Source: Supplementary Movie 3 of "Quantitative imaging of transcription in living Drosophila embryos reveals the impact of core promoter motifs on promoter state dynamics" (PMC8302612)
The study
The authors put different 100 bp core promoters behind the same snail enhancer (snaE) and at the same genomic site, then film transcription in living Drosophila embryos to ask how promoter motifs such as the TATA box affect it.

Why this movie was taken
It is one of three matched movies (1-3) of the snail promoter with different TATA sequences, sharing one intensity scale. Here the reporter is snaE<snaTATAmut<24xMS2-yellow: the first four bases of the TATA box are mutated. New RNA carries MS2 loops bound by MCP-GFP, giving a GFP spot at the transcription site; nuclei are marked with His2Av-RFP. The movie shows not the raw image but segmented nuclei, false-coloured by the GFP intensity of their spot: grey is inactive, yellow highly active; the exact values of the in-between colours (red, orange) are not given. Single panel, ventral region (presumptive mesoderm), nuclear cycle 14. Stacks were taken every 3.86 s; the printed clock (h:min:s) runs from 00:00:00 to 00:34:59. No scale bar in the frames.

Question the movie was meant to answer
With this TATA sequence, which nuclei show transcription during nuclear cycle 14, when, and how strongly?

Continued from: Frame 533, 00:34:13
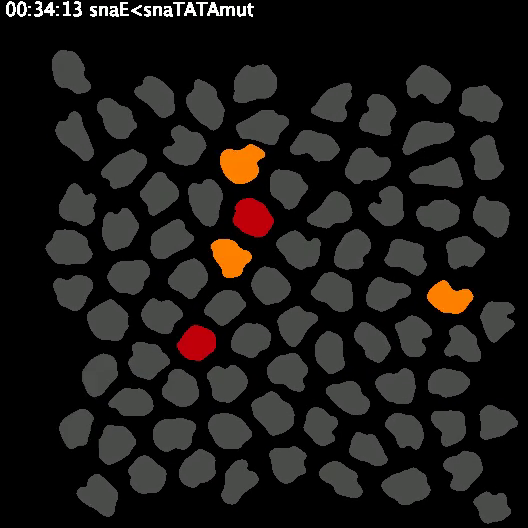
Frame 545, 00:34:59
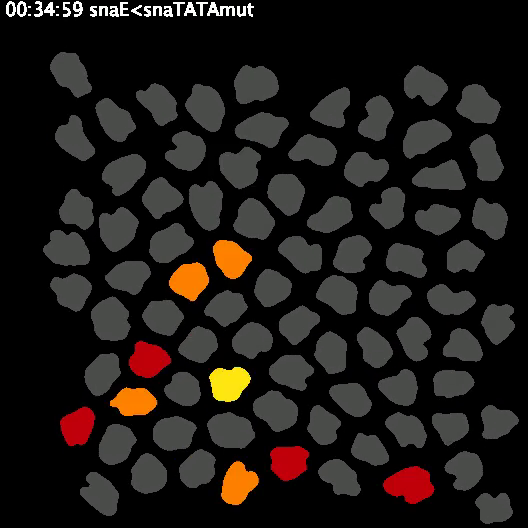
The TATA-mutant promoter ends the movie still transcribing in only a few nuclei. Two score in 11 or 12 of these 12 frames and are active at 34:59; one of them is a new start near 34:09, the other has fired for almost seven minutes and must have been reloaded. Two more are active until 34:52 and silent at 34:59, too briefly to show that their polymerases have run off. The neighbour of one of these is silent from 34:17 onward while it continues, which weakens the idea that the two genes are coupled.

Outside these four, one nucleus scores seven times, while 13 score once and three twice. The brief peak of ten active nuclei out of about 80 therefore includes many doubtful spots, and at 34:59 only two of nine are persistent.

Across the movie, this promoter gives late, sparse, unsynchronised firing that slowly involves more nuclei and occasionally lasts four to eight minutes. Infrequent productive initiation at the altered TATA box would explain it, but a further set of nuclei firing weakly near threshold is also likely. Only the matched movies can show what TATA itself contributes.

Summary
In the cycle 14 blastoderm, Dorsal and Twist are known to activate the snail enhancer. The core promoter converts that input into polymerase loading, helped by TFIID binding at TATA, which is altered here. MCP-GFP on nascent MS2 RNA reports polymerases currently on the gene.

After mitosis, paired, probably sister nuclei separated and enlarged by about 15% in 4 min, while only single-frame, apparently random flashes appeared. One nucleus flickered from 6:41, fired almost continuously from 9:31 to 14:09, then fired again from 17:33 to 22:00. A second fired from 17:22 to 25:47, over eight minutes. From 26 min about six nuclei fired together, peaking near 28:26; two of these lasted from 26:07 to 31:46 and from 28:10 to the end. The group dwindled near 30:06 and recovered by 34 min. Mean active nuclei rose slowly, from under one of 82 in the first eight minutes to nearly eight in the last minute, with a peak of twelve at 34:01. In all, about 22 of 82 nuclei had at least one run of close to a minute. Rare productive initiation fits the long bursts, alongside weak firing near detection in further nuclei.

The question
Which and when: convincing transcription was late, unsynchronised and scattered, with no clustering beyond chance. Recurrence between frames, not a single score, identifies the believable nuclei. The matched embryos, one each, differ strongly. With the intact promoter a quarter of nuclei were active by 4 min, half by about 9 min and 94% at 28 min. With the light TATA change almost none were active before 7 min and about half at 25–28 min. Here it was about 8% at 28 min. Stronger TATA damage thus goes with later and rarer activity. In other work, mutating TATA in a synthetic promoter under a snail enhancer also lowered burst amplitude (PMC8754644).

How strongly: the movie does not answer this. The three active classes occur about equally often and follow one another at random between frames, in all three matched movies and even in nuclei that fire continuously. Raw spots in a related movie of the same study keep their brightness over 8 s. Class therefore cannot be read as intensity here.

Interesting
First, a few nuclei fire for four to eight minutes while most stay silent. A polymerase probably needs about four minutes to cross this reporter (PMC13120686), so the longest bursts must involve reloading. I am fairly sure that starting is rare but some starts are productive. True intensity traces could separate a rare on-state from weak continuous firing; single-molecule RNA FISH would check for missed weak transcription.

Second, several long bursts are preceded by a minute or two of flickering, and one nucleus fired twice. This could be slow filling of the gene past threshold, or a promoter making failed attempts before it settles. I am unsure which. A brighter loop array or more sensitive detection would show whether the first polymerases arrive singly.

Third, the nuclei change from smoothly rounded to notched or lobed after about 26 min, when the fraction with deep notches rises from near zero to about a fifth. The matched embryos show the same, so the change is independent of reporter output. Cycle 14 nuclei are known to elongate with microtubules and the lamina protein Kugelkern involved, but that link is a guess here, and segmentation may exaggerate the notches. Imaging the lamina in normal and kugelkern-depleted embryos would test it.

